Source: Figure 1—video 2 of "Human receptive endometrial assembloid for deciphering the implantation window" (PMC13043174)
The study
The authors dissociate human endometrium from women of reproductive age (hysterectomy for benign disease) into single cells or small cell masses, embed them in Matrigel drops and culture them as 3D assembloids containing several endometrial cell types. They then treat some with hormones and compare them with the tissue at the time of embryo implantation.

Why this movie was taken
It is part of the basic description of the cultures, focusing on stromal cells. According to the legend of the matching still images, these are control (CTRL) assembloids, in expansion medium without added hormones. It is a single panel of transmitted-light time-lapse (KEYENCE BZ-X800E, 200x) covering 48 h; no fluorescent marker is used. The white arrows mark stromal cells and are overlaid on the image. The label "Stromal Cell 48h" is the same in the first and last frames, so it is not a running clock. The frame interval is not given and the frames shown have no scale bar. The black side bands are outside the image.

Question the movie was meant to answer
How do the stromal cells in these cultures look and behave over two days?

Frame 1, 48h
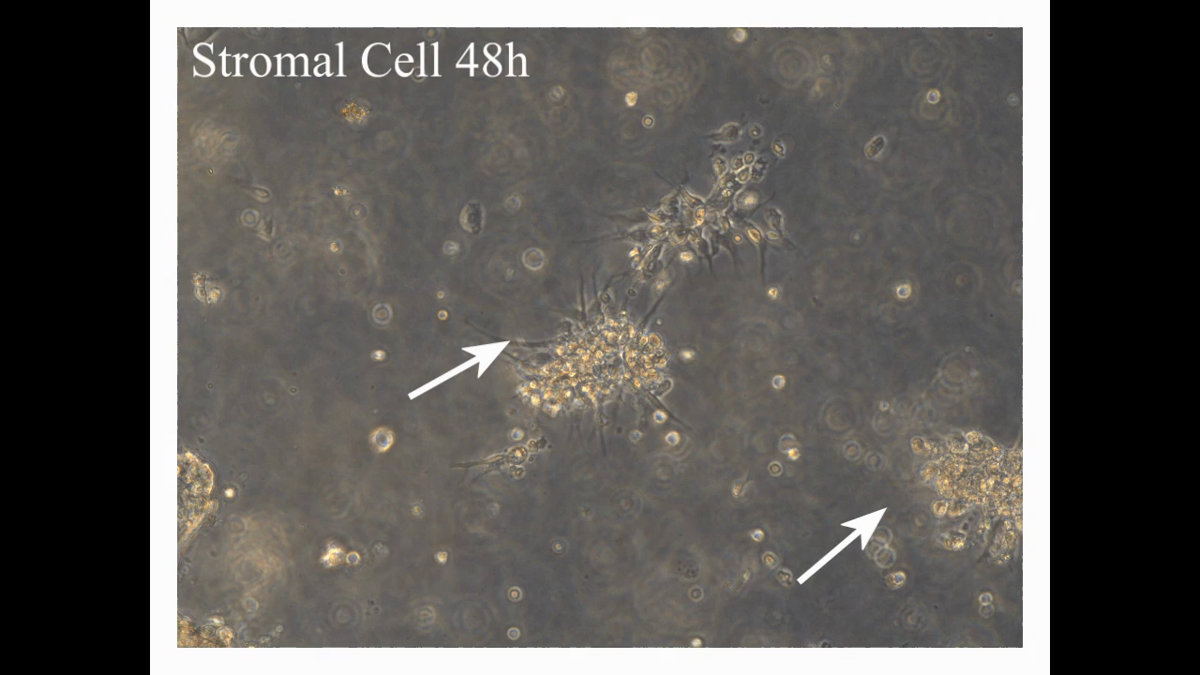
Human endometrial stromal cells, the fibroblast-like cells that support the glands, are rebuilding contacts here after the tissue was broken up and embedded in Matrigel, a laminin- and collagen IV-rich gel. In the uterus they make and remodel matrix, signal to the epithelium, and decidualise under progesterone. These control cultures receive no added hormone, so the movie probes their baseline behaviour: whether they spread, migrate, join up or pull on the gel. In other 3D cultures, fibroblasts do this by pushing out actin-based protrusions, gripping matrix through integrins and contracting with myosin.

The stromal cells are already engaged with the gel when filming starts. The central cluster is a packed mass of rounded, refractile cell bodies sending long, thin, tapering processes outward, and the looser group beside it does the same, with only a few cells between them. A small satellite group extends a process away from the central cluster. The arrows and this shape identify stroma, without a marker. By contrast, the compact body at the left edge has a smooth border, probably an epithelial, gland-like structure. Many scattered single cells remain round, so they are unspread, of another type such as leukocytes, or dying; one frame cannot tell.

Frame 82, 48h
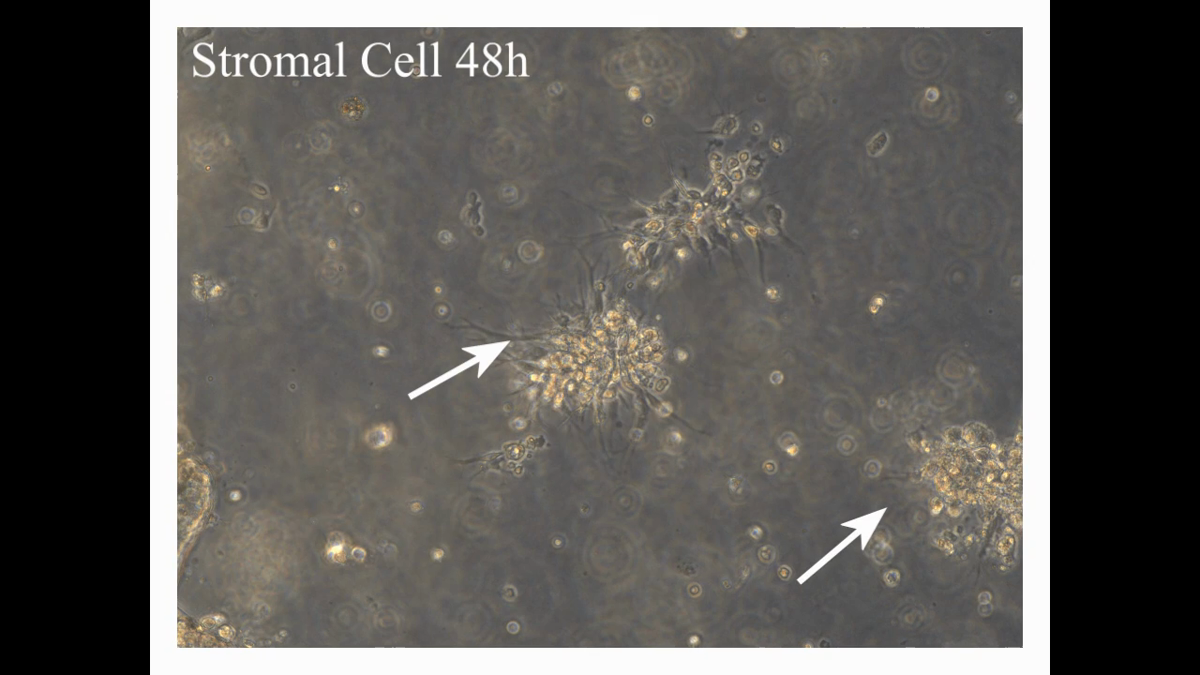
The stromal cells are growing outward into the gel while most of their cell bodies stay in the clusters. Processes around the central cluster have lengthened and multiplied: those at the upper arrow, already past its tip at the start, now reach farther, one on the side facing the looser group has forked, and cells along the edge are drawn out in line with them. The looser group also extends longer legs away from its core, and fine processes now emerge at the lower arrow. Actin-driven protrusion with integrin grip on the matrix probably underlies this, though new matrix cleavage or contraction cannot be seen.

Extension is not one-way. A straight process that ran from the central cluster toward the looser group is no longer visible, so it retracted, was remodelled or left focus. The two groups remain separate and show no clear compaction.

Most scattered round cells stay round, which makes delayed spreading less likely. The smooth-walled body at the edge keeps its wall almost where it was, so it shows no measurable enlargement yet.

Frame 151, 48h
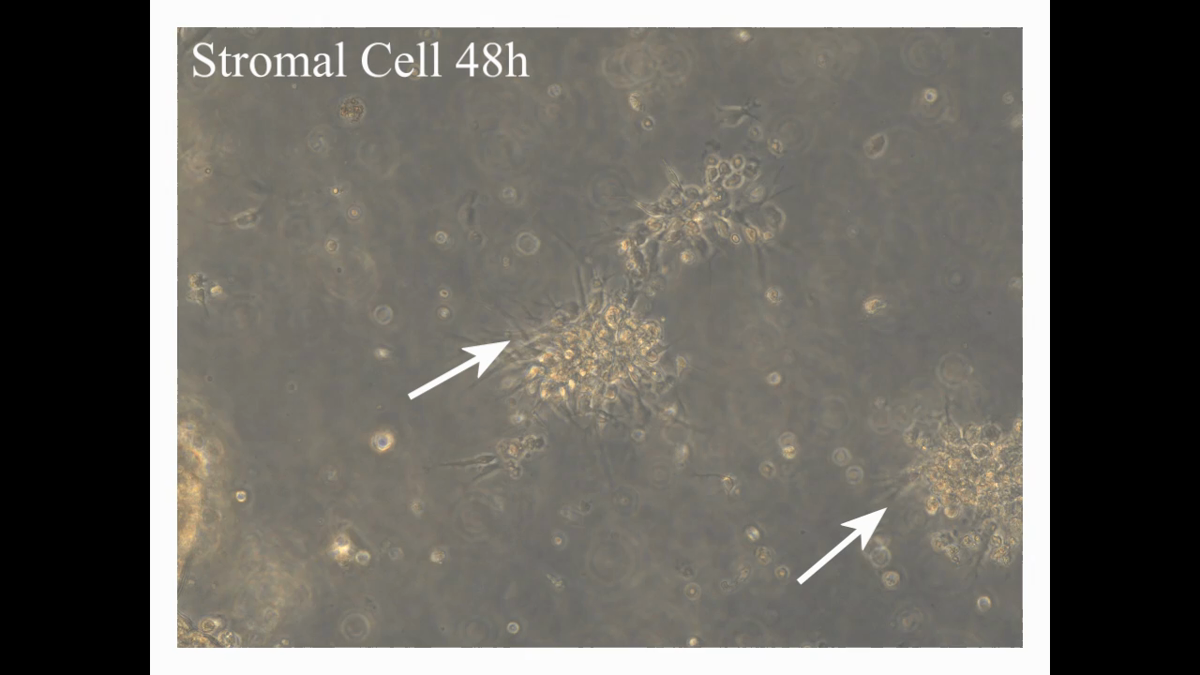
The stromal cells keep extending and realigning, and the central cluster and looser group are now joined by a short, nearly continuous chain of cells, with processes from the central cluster pointing into the same gap. This probably reflects cells moving along matrix or neighbours' processes, though true cell–cell junctions cannot be confirmed. The satellite group sends a longer process away from the central cluster and one of its cells is now spindle-shaped, while the lower-arrow cluster fans out more processes. Cores stay in place, so outgrowth still outweighs compaction.

A few isolated cells also elongate: one right of the satellite group now trails a thin process, and one above the looser group has become drawn out. This qualifies my earlier remark: most round cells stay round, but delayed spreading does occur in some.

The body at the left edge bulges more but has lost its crisp wall, so swelling and defocus remain inseparable. Lower contrast now makes the fading of fine processes at the upper arrow weak evidence for retraction.

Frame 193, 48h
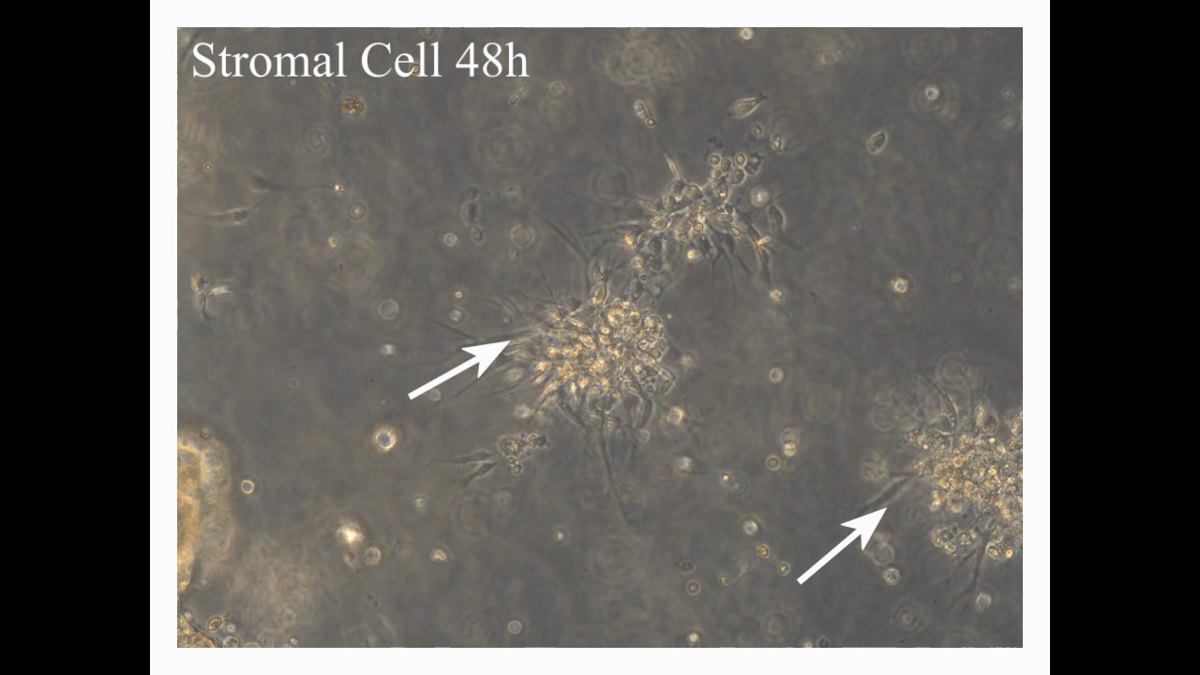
The stromal clusters are moving from thin exploratory protrusions toward sturdier outgrowth, with some cell bodies starting to follow. At the lower arrow, a broad, spindle-like extension now leaves the cluster, and another elongated cell projects from its upper side. The central cluster sends thick, tapering processes away from the looser group, which fans out longer legs of its own. Probably, integrin adhesions have held long enough for actomyosin to pull cytoplasm and nuclei forward, but neither is visible here. Two small round cells beside the upper-arrow processes have shifted toward the central cluster, a first hint that these processes also pull on the gel. The cores neither disperse nor clearly compact, and the cellular bridge between the two groups persists.

Long fine processes are clear again beyond the upper arrow, so their earlier fading was probably optical; sharper focus also exaggerates the apparent new growth. Several isolated cells above the looser group and near the left edge are elongated, while most others remain round.

The left-edge body shows a defined wall again, now clearly farther out at its side and top than in the opening frames. It has therefore probably enlarged, as an epithelial gland does when its lumen swells, although its focal plane has also changed.

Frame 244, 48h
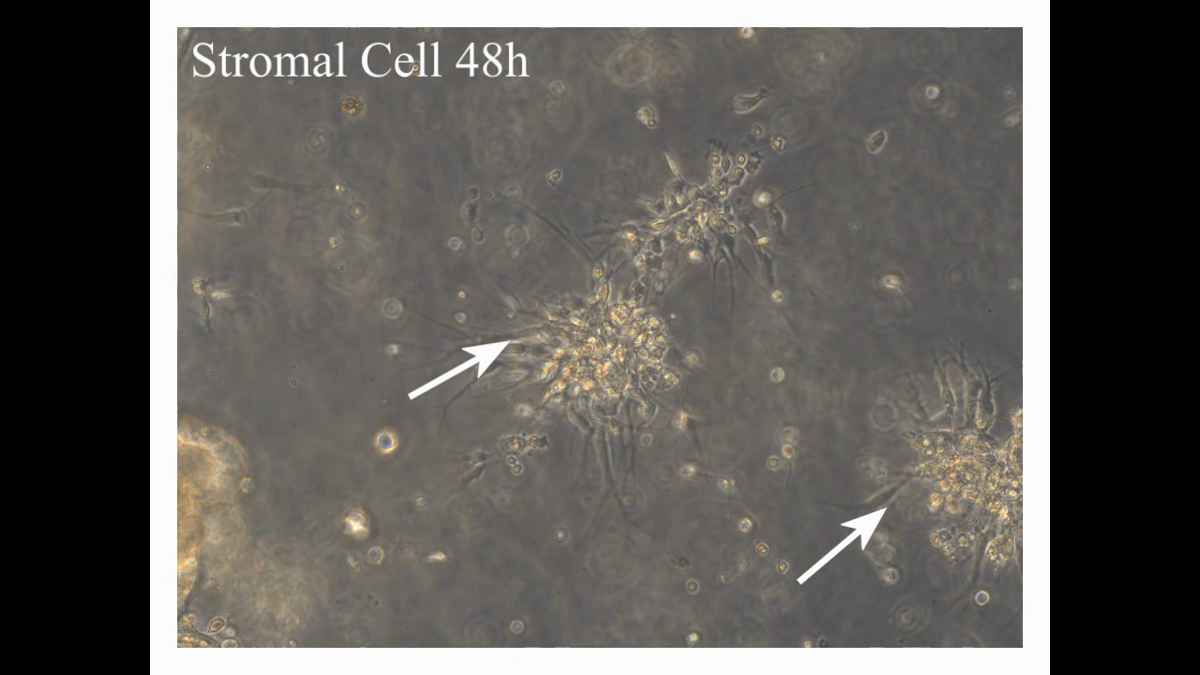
The stromal cells are now growing out in parallel groups. On the upper side of the lower-arrow cluster, several elongated cells project side by side and end in fine, branching tips. The long processes on the central cluster's far side from the looser group have become a bundle that splays at its end. Neighbours probably use the same matrix tracks, or the tension they create, to align, but fibre alignment is not visible.

Protrusion remains reversible. The broad spindle at the lower arrow has narrowed and now leads into a thin process, the satellite group's long extension has shortened, and one elongated cell above the looser group has rounded up. Rounding could be retraction, division or early death; no daughter cells identify division. Clusters and bridge persist.

The left-edge body's margin has advanced again and now reaches a nearby round cell. Continued enlargement, perhaps by luminal swelling, fits best, though its blurred wall leaves some defocus possible.

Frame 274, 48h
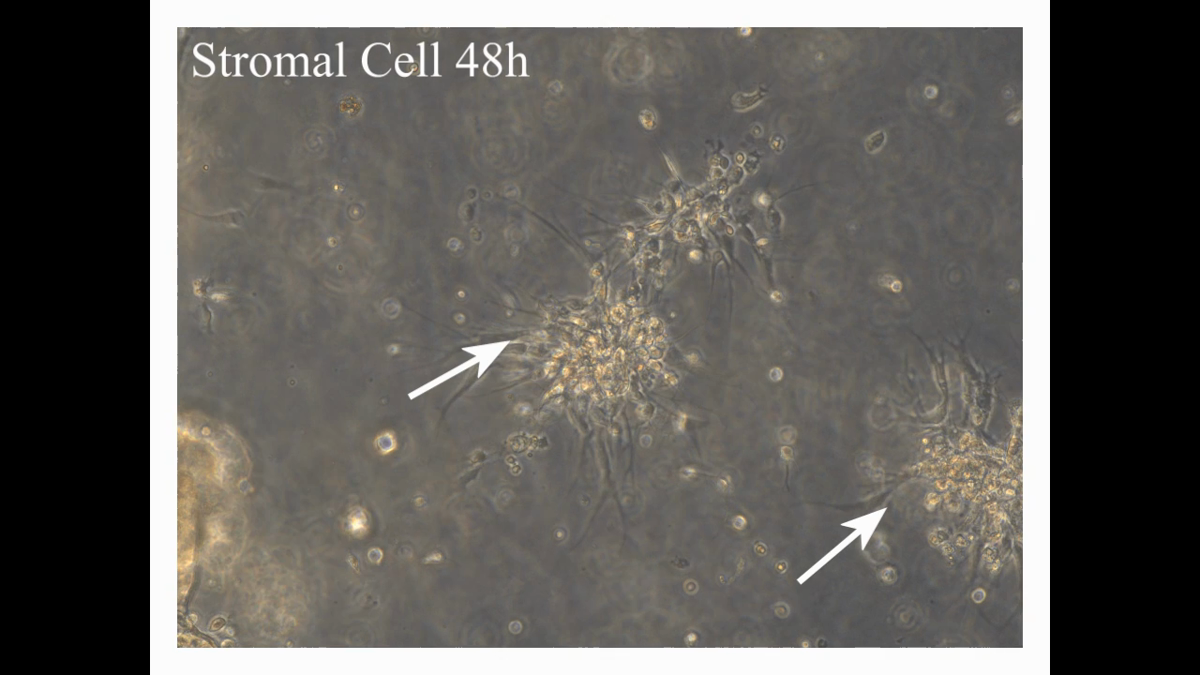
The stromal cells are still growing outward, with leading tips advancing while the cores hold position. On the upper side of the lower-arrow cluster, the side-by-side cells reach farther into the gel, and the outermost now bends into a curved shape. Beyond the upper arrow, one process is longer and better defined, and the splayed bundle on the central cluster's far side from the looser group has spread a little. This fits continued actin-driven probing from anchored cells, with neighbours probably guiding direction. The bridge persists, and no clear compaction shows that any pull on the gel is drawing the clusters together.

Isolated cells differ: one right of the satellite group keeps a distinct trailing process, while a previously irregular cell above the looser group has rounded up.

The left-edge body's margin now overlaps the nearly stationary round cell beside it, modestly strengthening the case for real enlargement, though a focus change or overlap at different depths could look the same.

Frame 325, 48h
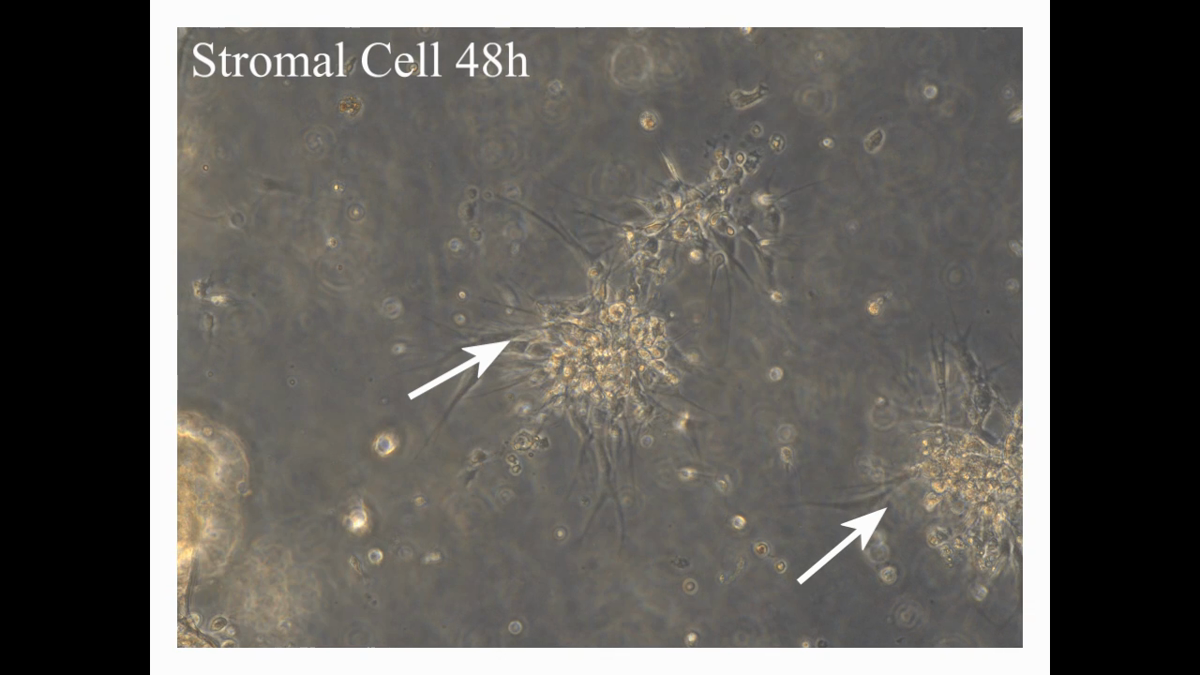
The stromal cells are still probing outward, and some processes lengthen while others withdraw. At the lower arrow, the extension is now a longer, straighter fan reaching farther into the gel, and below the upper arrow a tapering process has also advanced. The cells on the upper side of the lower-arrow cluster look thinner and the curved outermost cell has lost its arc, probably because its adhesions released and it retracted or straightened. The cores and the bridge persist without clear compaction.

Isolated cells seem less stably anchored: the one right of the satellite group has lost its trailing process, and an elongated cell near the left edge is now rounded. All of this lies between two consecutive images, so rates cannot be read, and a thin process could also slip out of the focal plane.

The left-edge body now shows a sharp, cell-lined wall at its expanded margin, beside the same round cell. This further supports real enlargement and an epithelial identity; luminal swelling and cell growth both remain possible.

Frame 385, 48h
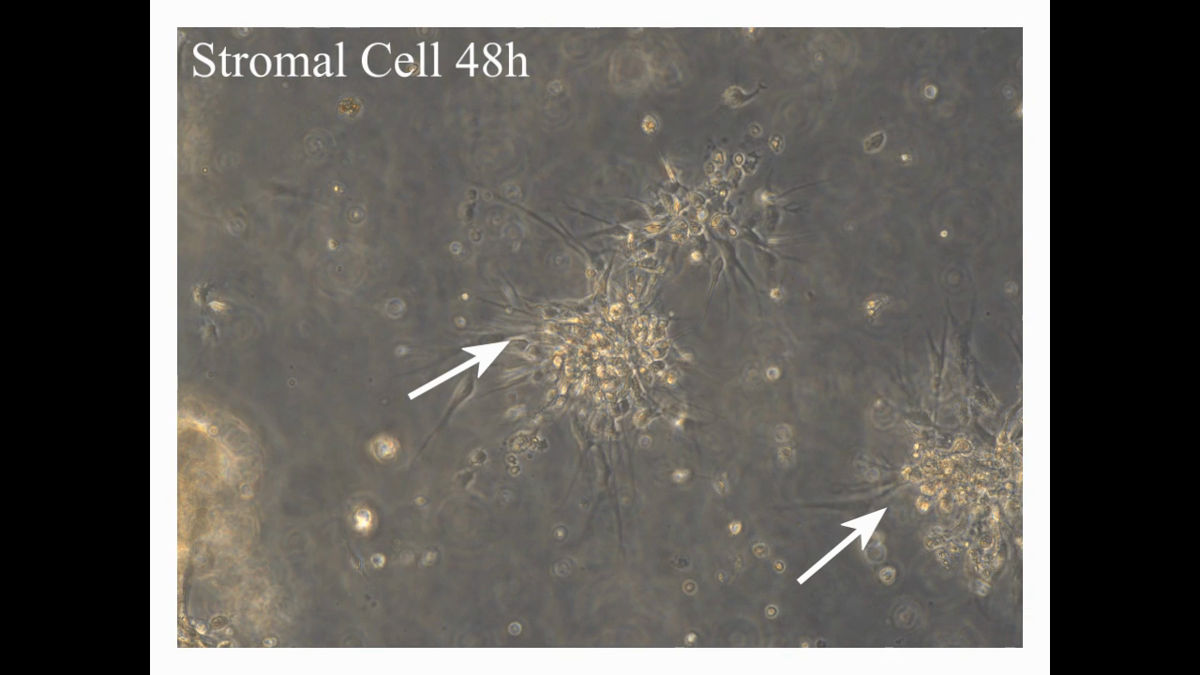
The stromal cells are now carrying cell bodies into the gel, not only processes. Below the upper arrow, the thin process noted earlier has become a spindle-shaped cell: its thicker body lies outside the central cluster and its tapered tip points farther away. This is the clearest sign yet of mesenchymal-type migration, in which a leading process anchors and actomyosin probably pulls the nucleus and cytoplasm after it; neither can be seen here. At the lower-arrow cluster, the core margin bulges toward the arrow while the fan thins. The bridge persists, and the looser group's legs still splay outward, so outgrowth continues without clear gathering.

An isolated cell above the looser group is now teardrop-shaped with a thin tail, so some single cells still polarise.

The left-edge body extends a little farther upward and seems to meet the hazy body below it, but both have blurred walls. Growth is possible; fusion cannot be told from overlap at different depths.

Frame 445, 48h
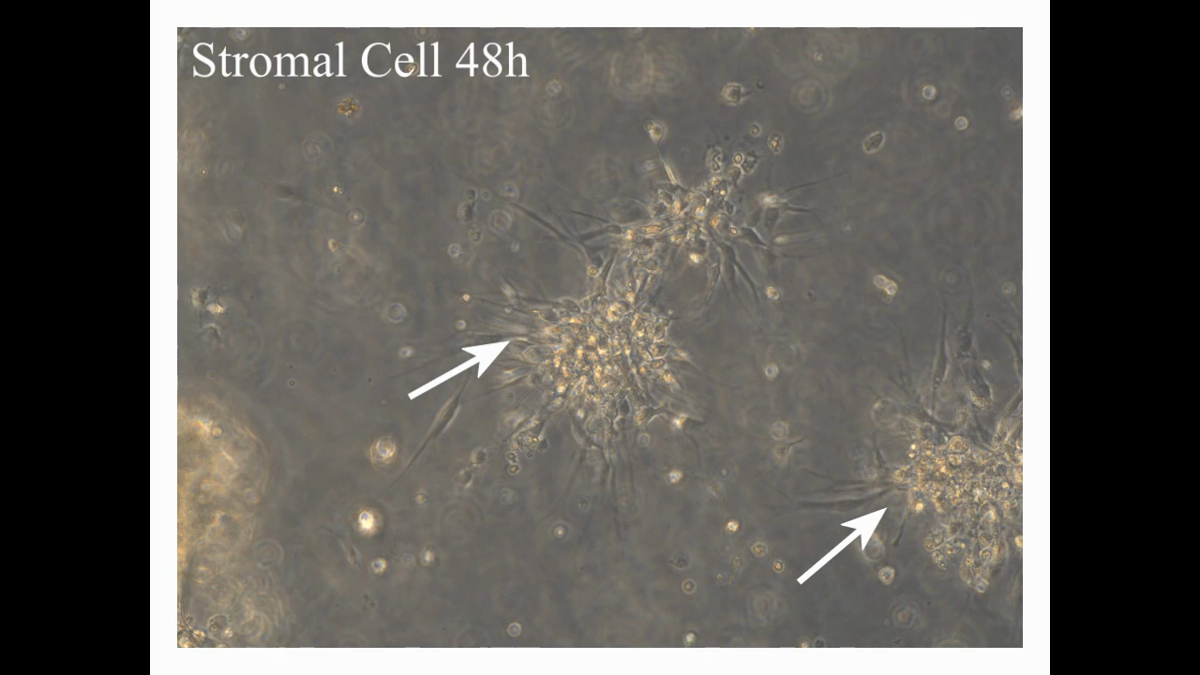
The stromal cells are continuing to migrate outward. The spindle-shaped cell below the upper arrow now lies farther from the central cluster, with its thick body and leading tip displaced together, so this is translocation, not just a longer process. At the lower arrow, the fan again contains thickened, spindle-like bodies, probably cytoplasm moving into established protrusions. The looser group's legs lengthen on several sides, while the cores and bridge hold.

The looser group also sends a spindle with a thin extension that now appears to reach the rounded cell above it, possibly a new contact, though the two could lie at different depths. The teardrop cell nearby has shortened its tail, so polarity remains reversible.

An isolated cell between the looser group and the lower-arrow cluster became a broad oval, then two-lobed. It has switched between round, drawn-out and lobed shapes since the first hours without leaving its neighbourhood, so restless blebbing or amoeboid shape change, perhaps of a leukocyte, fits better than division.

The left-edge body shows no clear further growth.

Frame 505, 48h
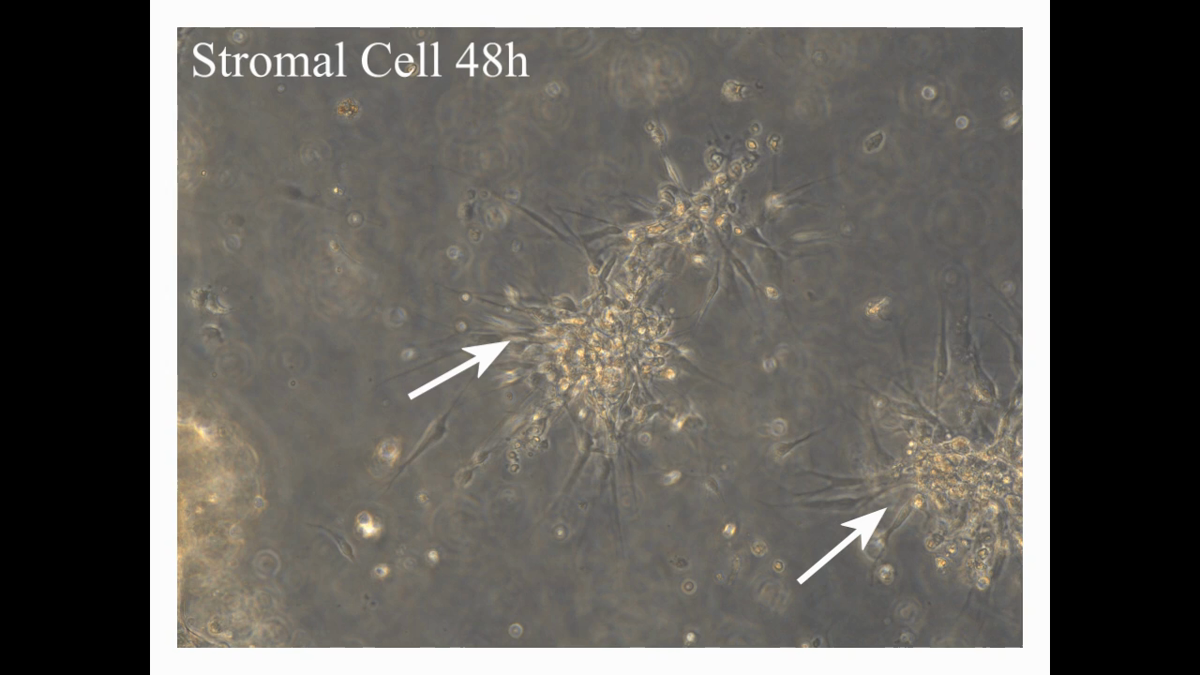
The stromal cells are still invading the gel, and outgrowth is spreading from single leading cells to groups. The spindle-shaped cell below the upper arrow moves only a little farther out, keeping long processes front and back, so its translocation has slowed. Behind it, two cells beside the central cluster now form an elongated chain pointing the same way, perhaps following similar matrix cues. The lower-arrow fan has resolved into several separate spindles, and thicker cells line that cluster's upper side, although sharper focus accentuates both.

Two isolated cells, one near the left-edge body and one just outside the lower-arrow cluster, now show clear, tapering processes, more evidence of late polarisation.

The restless cell between the looser group and the lower-arrow cluster is again one compact, irregular body. The bright body near the left-edge body is still lobed, as it has been since the start, so persistent blebbing or a clump of cells explains it better than a division.

The cores and bridge hold, with no clear pulling together of the clusters themselves.

